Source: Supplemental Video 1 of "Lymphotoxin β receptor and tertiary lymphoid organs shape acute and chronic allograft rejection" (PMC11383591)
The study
TLOs are lymph-node-like structures that form in chronically inflamed tissue. The authors use mouse kidney transplantation and changes to the lymphotoxin pathway to study what TLOs do, and image live immune cells in TLOs under the kidney capsule of anaesthetised mice.

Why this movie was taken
To follow CD8 T cell movement in TLOs before and after antigen. The mice are RIP-LTα transgenics, which form kidney TLOs spontaneously, with CD11c-YFP bone marrow. OT-I CD8 T cells (dsRed) were transferred one day before imaging; antigen was anti-DEC205-OVA with FGK4.5. Red: OT-I T cells; green: dendritic cells (CD11c-YFP); cyan: capillaries (Evans Blue). Four two-photon movies are side by side, left to right: 0 (no antigen), 1, 3 and 6 hours after antigen. Each is looped, so playback may restart. Recordings lasted about 30 min per location; frame interval is not stated. Coloured lines are probably cell tracks; their colour code and the scale bar length are not given.

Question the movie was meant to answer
How do OT-I T cells move within TLOs at each time relative to antigen?

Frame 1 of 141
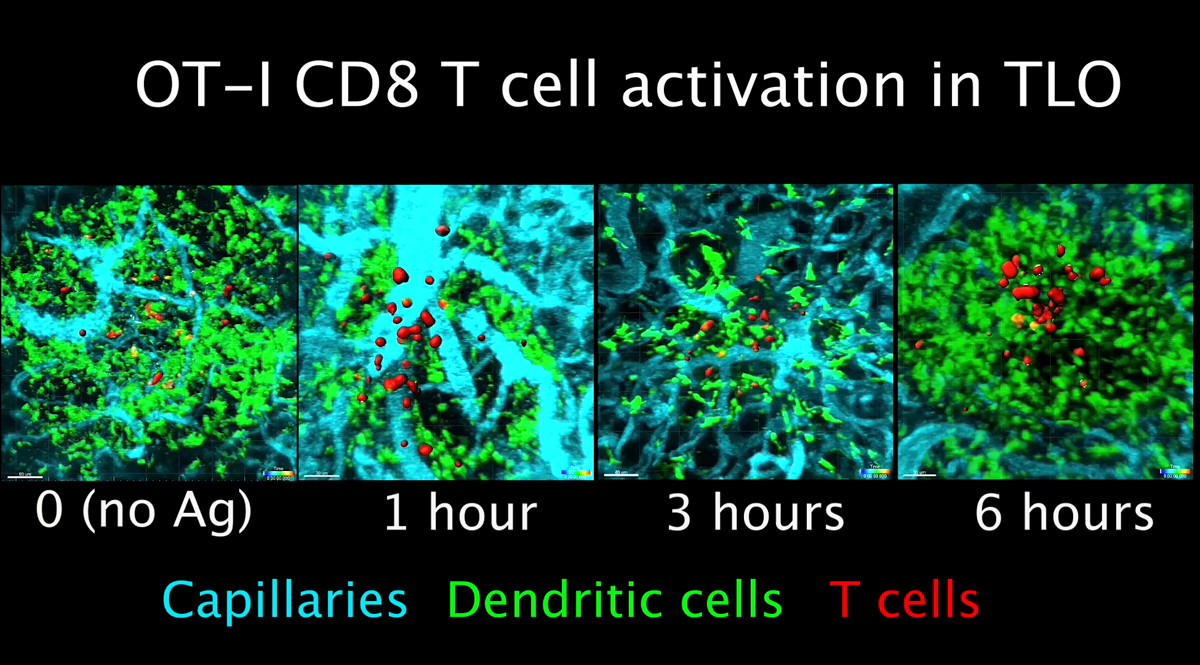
Each panel shows a kidney tertiary lymphoid organ, in which lymphotoxin-driven inflammation has assembled a lymph-node-like site where T cells can meet antigen-presenting cells. CD11c-YFP dendritic cells form a dense meshwork among Evans Blue-filled vessels, and the transferred OT-I cells, specific for an ovalbumin peptide on H-2Kb, are already inside it one day after transfer, before any antigen in the 0 h panel. In lymph nodes, naive T cells crawl rapidly over stroma and dendritic cells, then slow or stop when their receptor finds its peptide. Anti-DEC205-OVA delivers ovalbumin to DEC205-bearing dendritic cells, and FGK4.5 activates them through CD40; the experiment asks whether the same arrest happens here.

Without antigen, OT-I cells lie dispersed among dendritic cells. At 1 h many lie along or over a large branching vessel, perhaps recent arrivals or perivascular cells, though projected depth could place them there. At 3 h they are loosely scattered near the centre, while at 6 h many crowd into one group within the dendritic cell field, as expected if they were held around presenting cells. These are separate sites with differing architecture, and overlap does not prove contact, so only movement can show whether the cells are scanning or arrested.

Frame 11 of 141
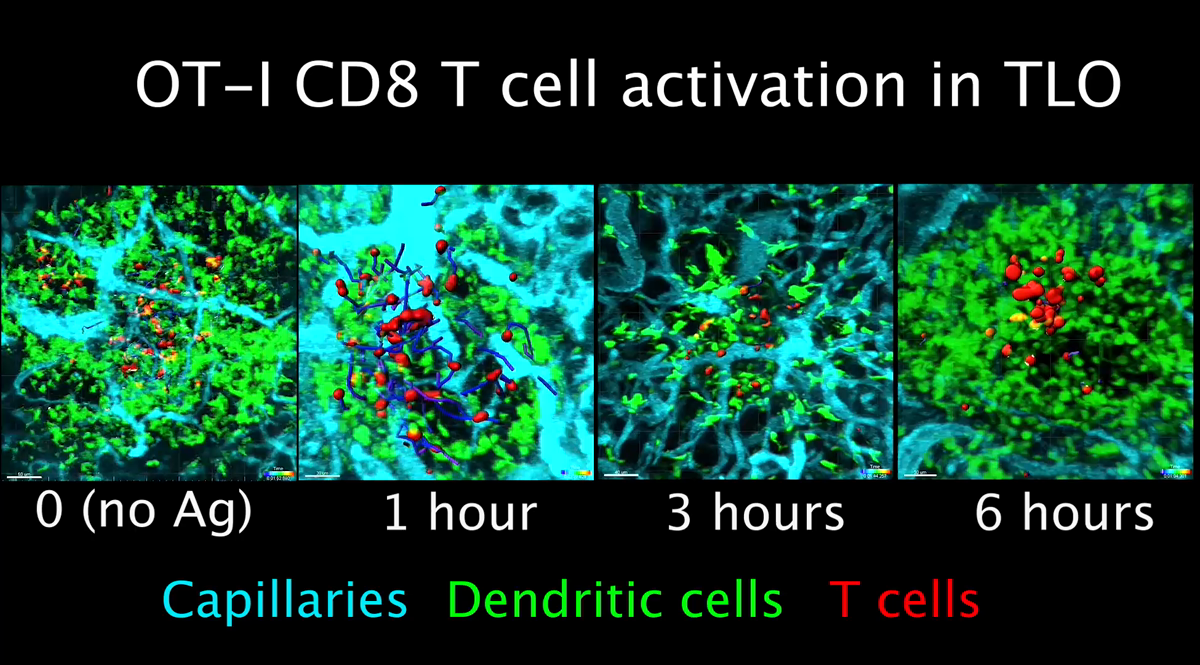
At 1 h after antigen, the OT-I cells are still actively searching the TLO. Their tracks lengthen in many directions, some straight and some turning, and many cross the dendritic cell network. This weakens my suggestion that they are held along the large vessel. Gradual, divergent paths fit amoeboid crawling, probably driven by actin and chemokine cues, rather than transport in blood. The vessels and dendritic cells also shift in view, so newly visible cells may come from another depth rather than from recruitment.

Without antigen, OT-I cells also change position, but tissue drift there makes motility harder to judge. At 3 h they move only slightly around the centre. At 6 h the main group keeps nearly the same arrangement while a few outlying cells shift, as expected if T cell receptor signalling and LFA-1 adhesion were holding cells on antigen-bearing dendritic cells. The panel clocks run at different rates: this stretch spans about 2.4 min at 1 h and 1.9 min without antigen, but only 1.7 min at 3 h and 1.1 min at 6 h, so the stillness at 6 h has had the least time to prove itself.

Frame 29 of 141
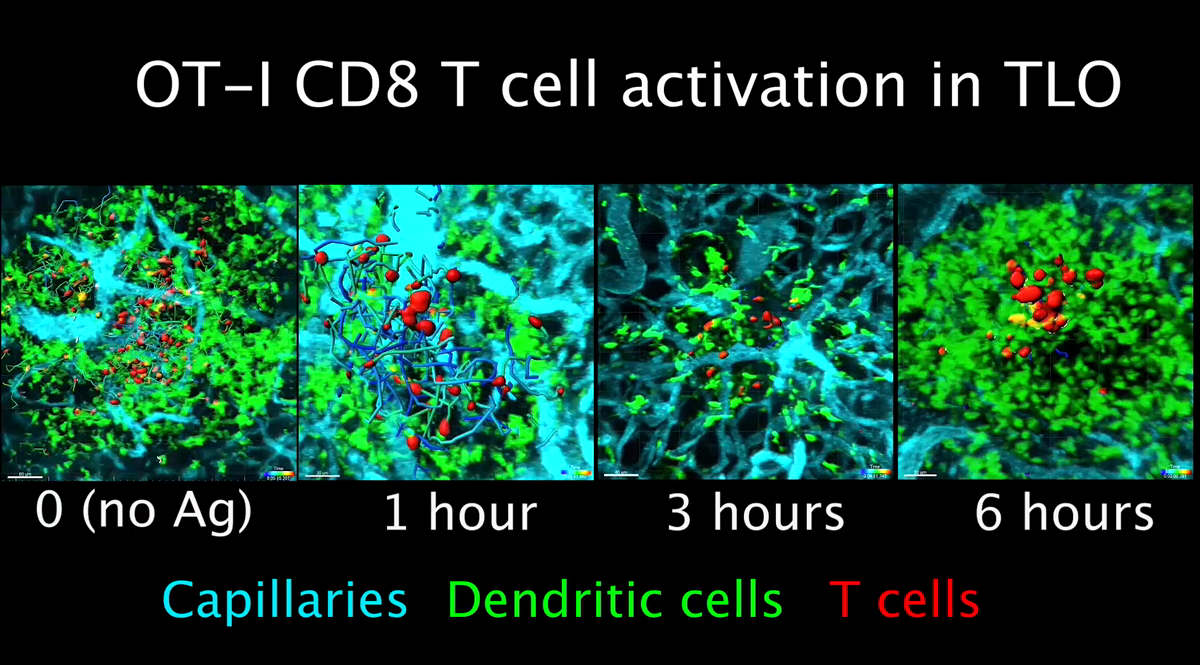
Over this interval the contrast between searching and held OT-I cells sharpens. At 1 h after antigen, the cells keep crawling through the dendritic cell network along bent, crisscrossing paths. The central cluster loosens and re-forms, so any pauses there are probably brief. Dendritic cells may not yet display enough peptide-H-2Kb: ovalbumin bound through DEC205 must be internalised, processed and cross-presented. Brief contacts could already be signalling, as in the early phase of priming in lymph nodes, where moving contacts are enough for calcium and NFAT signals [PMC6743022].

Without antigen, fine tracks now run in varied directions, which supports real motility despite the tissue drift and gives a baseline that the 1 h cells resemble. At 3 h most cells keep their places, but one on the vessel side of the group crawls some 20 µm in about 2 min and another works across its upper edge, so not every cell is held. At 6 h the main group keeps its arrangement beside dendritic cells for about 2 min of panel time, consistent with antigen-dependent arrest. Cell positions support this independently of how many tracks are drawn, though local crowding or cell damage could also limit movement. The scale marked "Time" suggests that track colour encodes time, not speed.

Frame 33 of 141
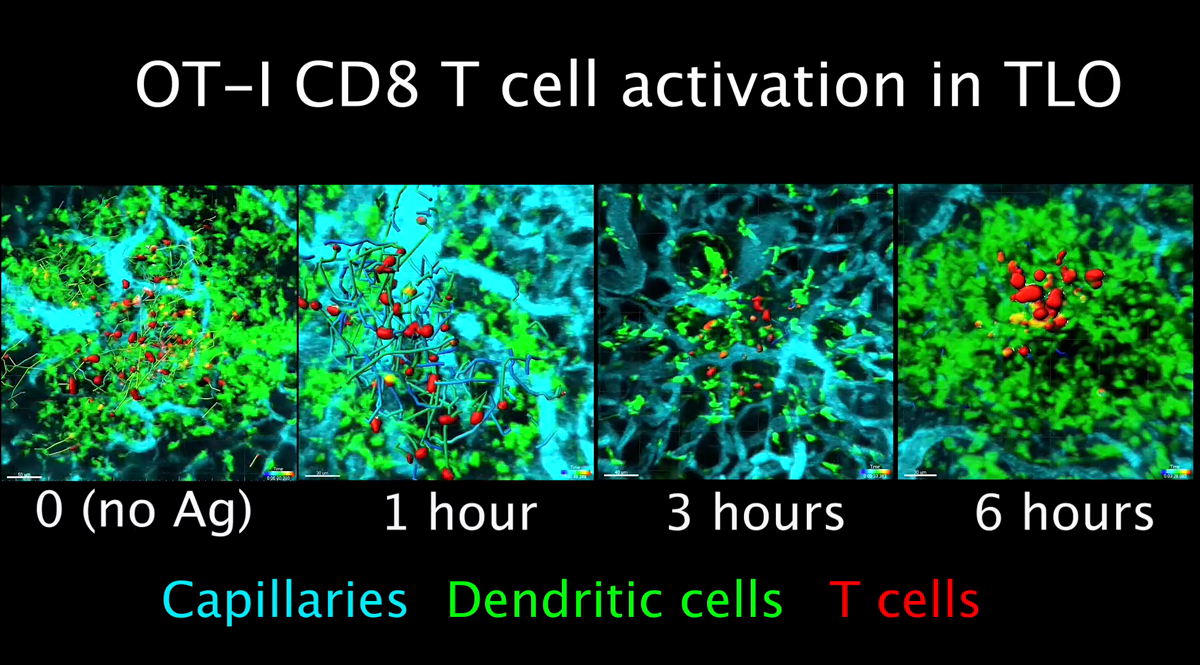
OT-I cells without antigen are now clearly patrolling the TLO. The group low in the dendritic cell field thins, its cells take up new positions toward the edges, and fresh tracks run in different directions. Common tissue drift, still visible in the vessels, cannot produce such divergent paths. Scanning before antigen therefore appears to be intrinsic, probably guided by stromal chemokines as in lymph nodes. This panel's scale bar appears to stand for a longer distance than the 1 h bar, so its steps look smaller than they are.

At 1 h, cells in the lower dendritic cell field continue outward along lengthening tracks, further evidence against durable arrest. The large central body drops out in a single step of about 15 s and a row of cells appears near the same place in the next, too fast for crawling away and back, so a change in imaged depth or detection is likelier than a cluster dispersing. At 3 h, an upper cell stretches out and touches its neighbour while most others, like the main group at 6 h, hold their places over this 40 s or less. That fits antigen-dependent contacts at both times, though the contacts themselves are not resolved.

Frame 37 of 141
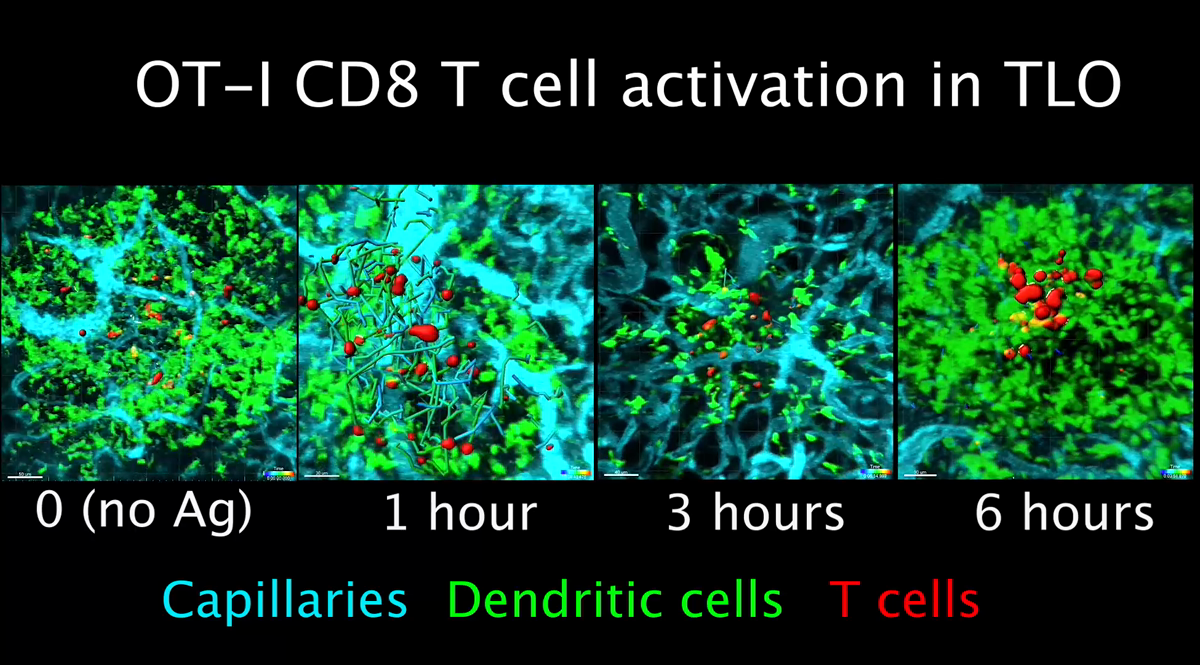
OT-I cells at 1 h after antigen still meet and part without settling. Neighbours near the centre of the dendritic cell field come together until they appear as one large body, while an upper group that had merged in the same way separates again. These are probably cells touching or overlapping in depth, drawn as one surface, rather than fused cells. Others keep moving between and beyond the tracks, so scanning with short encounters remains the better reading.

Without antigen, cells kept shifting among dendritic cells until the tracks and most T cells vanished at once and the vessels jumped. That is the loop restarting, not death or exit, since the view matches the opening one; this recording therefore covers only about 6.5 min. The restarted view has far fewer OT-I cells than the end of the loop, which could reflect recruitment, but tissue drifting through the imaged depth explains it as well.

At 3 h one OT-I cell crawls out of a ring of dendritic cells toward the main group, leaving a straight track of about 20 µm in some 40 s, while most central cells stay put. It is too fast to be under a stop signal, so antigen has not halted every cell here. At 6 h the main group holds its arrangement, still consistent with antigen-dependent arrest.

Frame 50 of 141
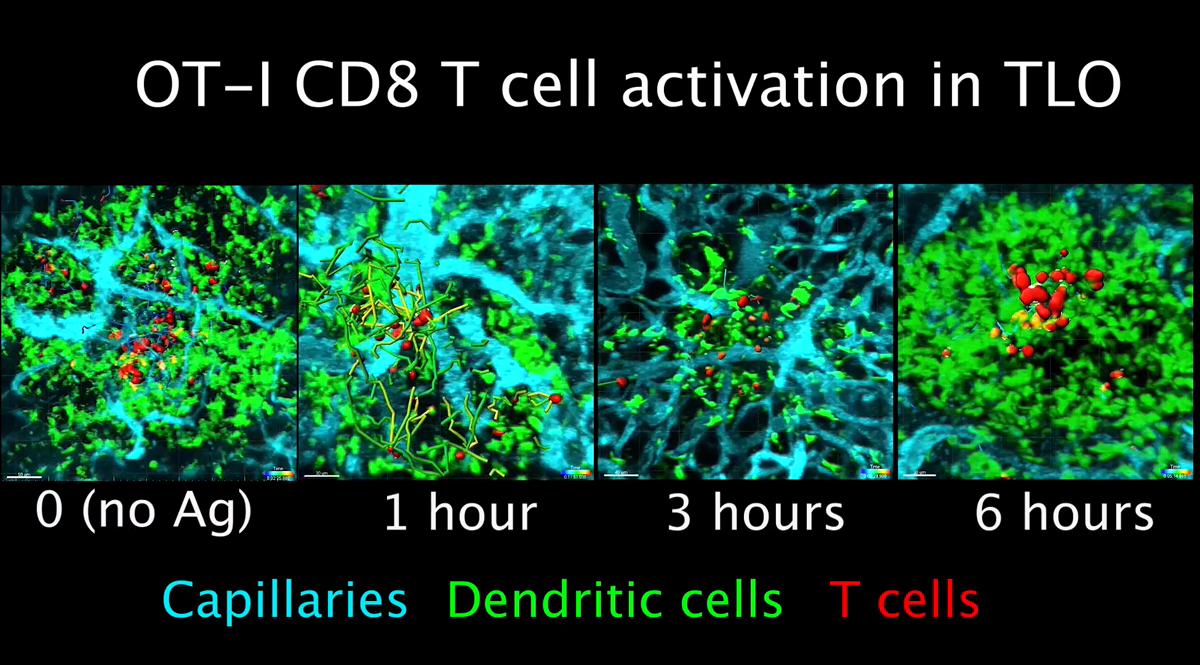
At 1 h after antigen, OT-I cells are still searching, but their search now brings several together. The large central body separates into two within a short time, supporting my view that it was neighbouring cells drawn as one surface. Many T cells then drop out of view while their tracks remain and the vessels dim, so lost depth or signal is likelier than exit. By the end, several visible cells gather near the centre of the dendritic cell network, where the newest tracks crowd together. Older segments fade and newer ones take a later shade, so track colour does appear to encode time. The gathering may be an early attraction to activated dendritic cells, perhaps through chemokines, but earlier groups did not last, so it is not yet arrest.

Without antigen, the second pass repeats the opening gathering and regrouping, so it adds no independent support. At 3 h, an OT-I cell enters from the edge and crawls about 20 µm inward in some 30 s, while central cells make small moves: motility at this site is intact, and the restraint is local.

At 6 h, the main group holds while a few outlying cells appear or shift. That selective immobility favours local retention, probably by antigen-bearing dendritic cells, over general loss of motility.

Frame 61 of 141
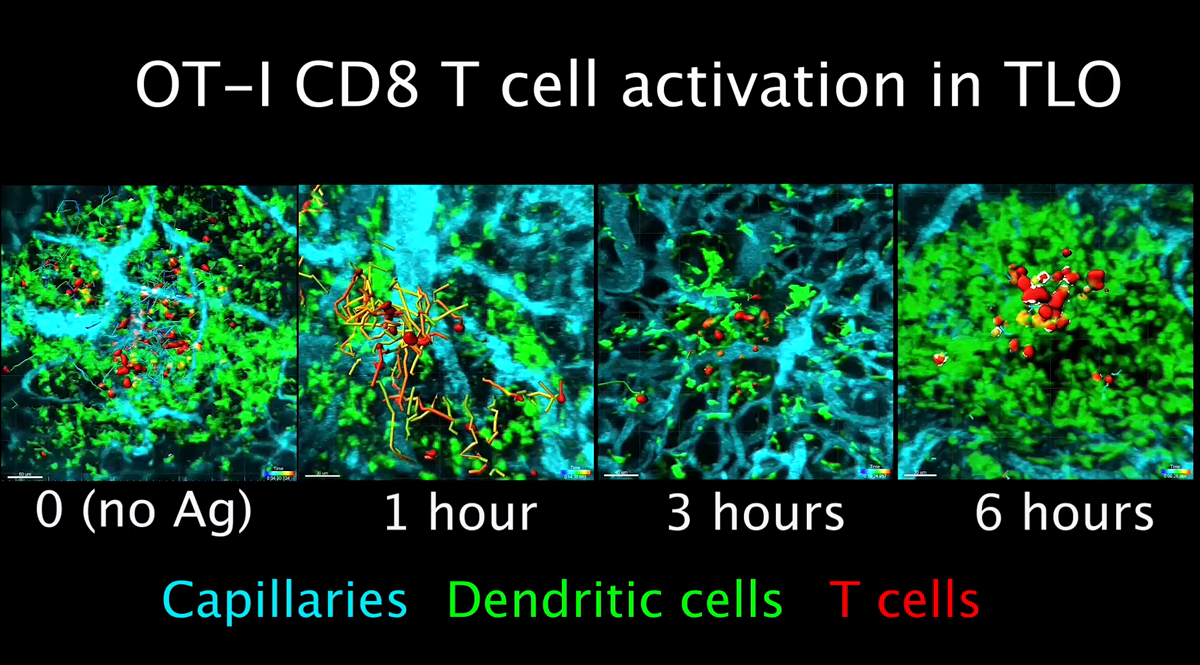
OT-I cells at 1 h after antigen keep revisiting the same part of the TLO rather than leaving it or stopping. The gathering I noted beside the large vessel loosens, some cells stretch out as crawling T cells do, and a different set collects there by the end. New track segments tangle over older ones in this zone, while others run long and fairly straight through the lower dendritic cell field. Repeated local scanning, probably favoured by chemokines or brief peptide-H-2Kb contacts, fits better than arrest.

Without antigen, cells redistribute as fine, tangled tracks spread, but this is the second pass of the same recording, so it illustrates patrolling rather than confirming it. At 3 h, the outlying cell crawls on for about 30 µm within a minute and then holds its place for at least a minute while central cells shift slightly, so motility is interrupted rather than lost. At 6 h, newly drawn tracks stay tightly coiled beside their cells and the main group holds, further support for retention, though the cause of arrest remains inferred.

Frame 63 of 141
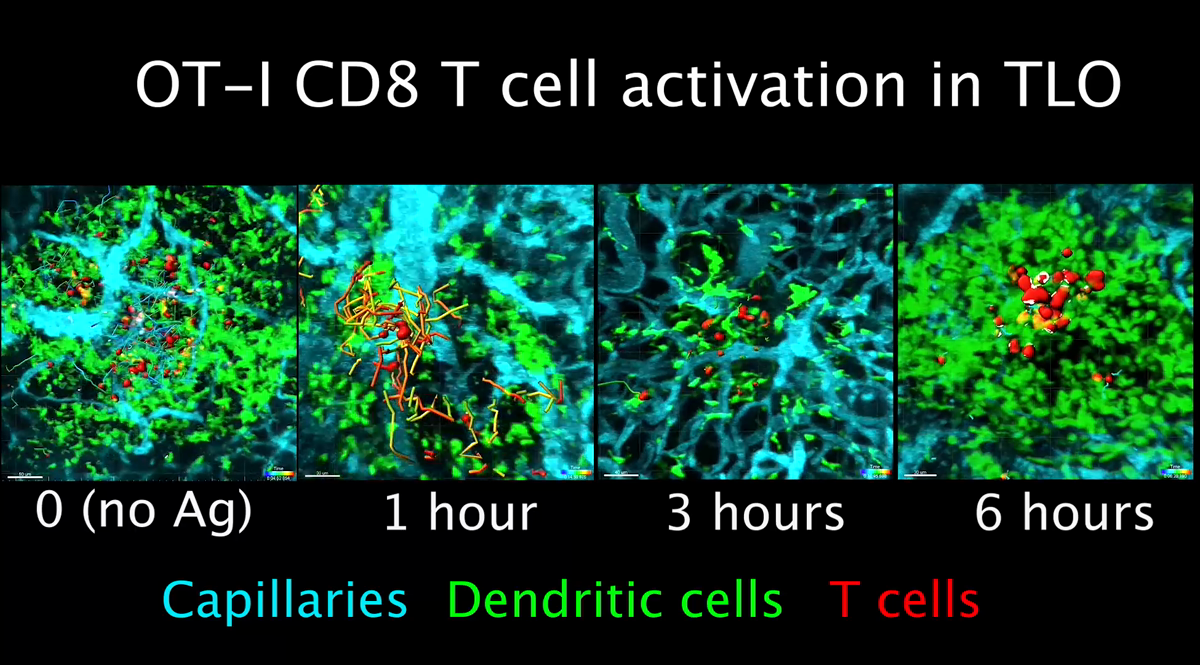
OT-I cells at 1 h after antigen are still shifting locally. The group beneath the large vessel rearranges in successive steps: two adjoining cells near its middle shift and give way to a tighter pair closer to the vessel's left side, while others leave the spot. By the panel clock this spans only about half a minute, so it shows that the cells are not locked in place but cannot say whether their contacts are too brief to deliver a stop signal.

Fewer T cells are now visible in this panel. Those at the ends of the right-hand tracks disappear between neighbouring frames while their tracks remain, so they probably left the imaged depth or were missed by the surface rendering, rather than died or entered a vessel.

Without antigen, a replay, cells again redistribute among dendritic cells. At 3 h, central cells change shape and shift slightly without leaving. At 6 h, the main group keeps its arrangement, with only minor changes in apparent cell outline, but over just 13 s.

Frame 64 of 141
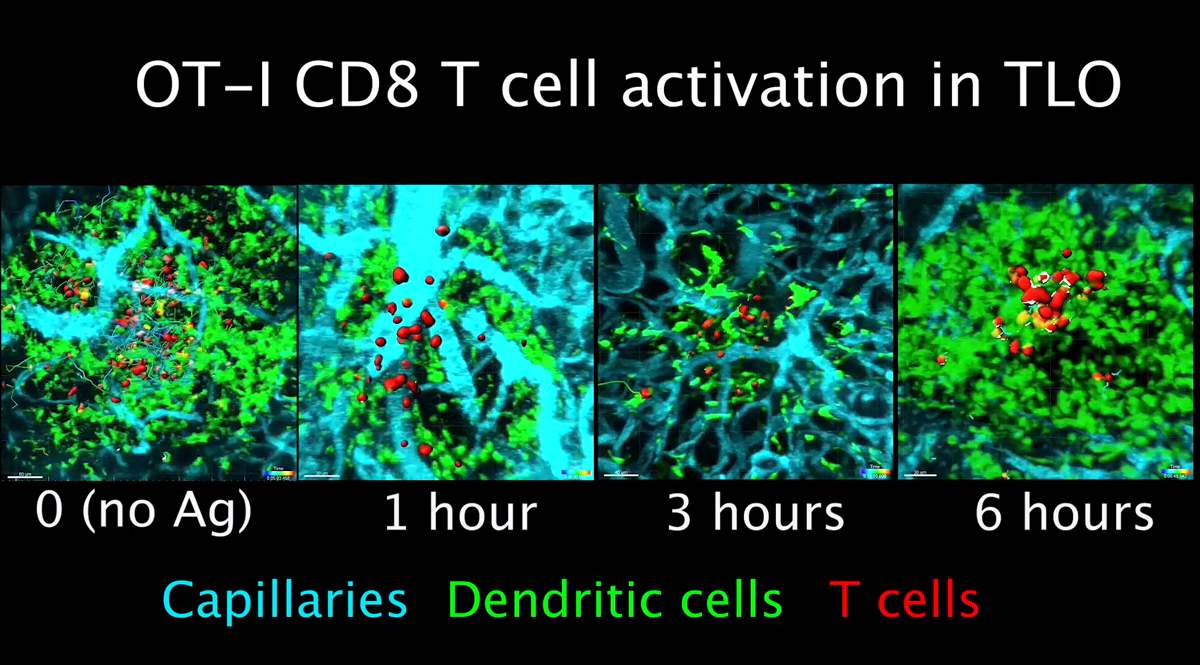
The OT-I cells at 1 h after antigen have not suddenly reassembled along the large vessel. The recording has looped: the panel clock returns to zero, all tracks vanish, and vessels, dendritic cells and T cells jump together to the arrangement of the first frame. What follows there will repeat the same behaviour, not add new evidence.

The jump does let us compare start with end. More than twenty OT-I cells are visible at the start, spread over the vessel and its branches, but only a few remained among the tracks at the end. The Evans Blue-filled vessels had dimmed too, which supports my view that the tissue drifted in depth or the signal weakened, rather than that T cells died or left the TLO. The final cell count therefore says little about retention.

In the other panels, OT-I cells continue as before: small redistributions without antigen, slight shifts at 3 h, and a held main group at 6 h.

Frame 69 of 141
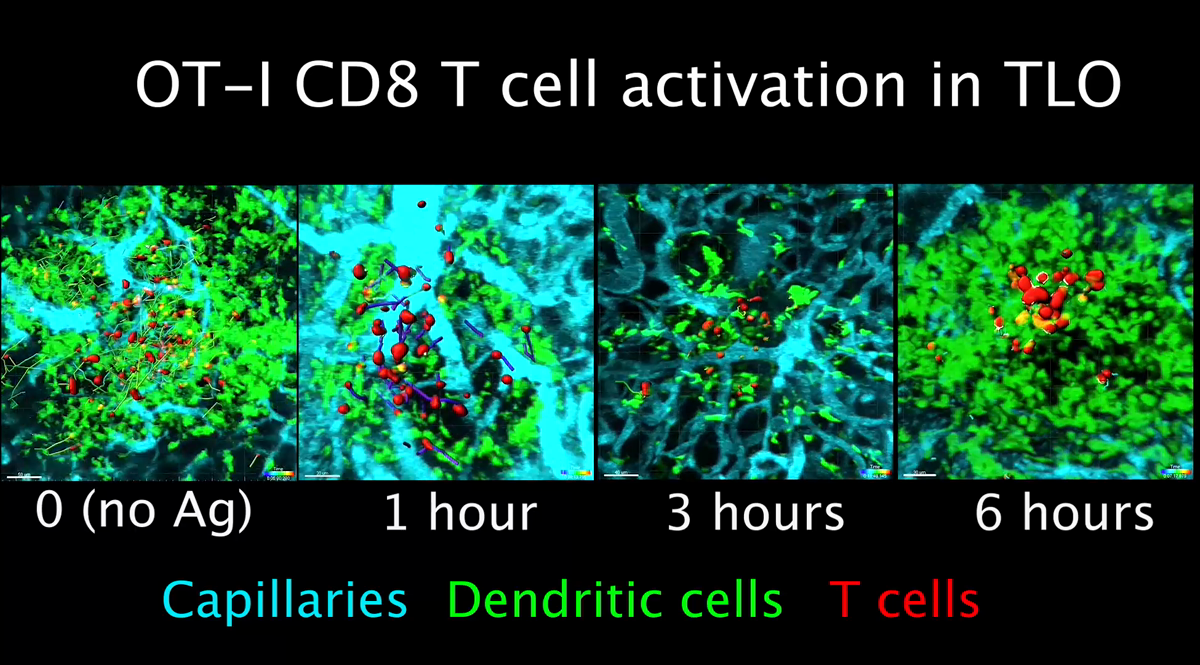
OT-I cells without antigen patrol as a population rather than settling on any one dendritic cell. The clump beneath the crossing vessel breaks up within about a minute, and its cells spread through the lower dendritic cell field while others turn up toward its left edge, where long, bent tracks accumulate. This is the second pass, so it shows again what was seen before. The vessels change outline too, so some arrivals probably come from another depth, but the varied track directions still require active crawling. Clumping alone is therefore no sign of antigen recognition in this TLO; what matters is whether the clump lasts.

The 6 h group passes that test: it has kept nearly the same arrangement for most of the past seven minutes, and its visible tracks stay short and close to the cells, as expected for stable contacts with peptide-bearing dendritic cells. This panel is still on its first pass, so its stillness is new evidence. At 3 h, central cells barely move over this short interval.

The 1 h panel is replaying its opening, with tracks again extending in diverging directions, so it adds no independent support for early scanning.

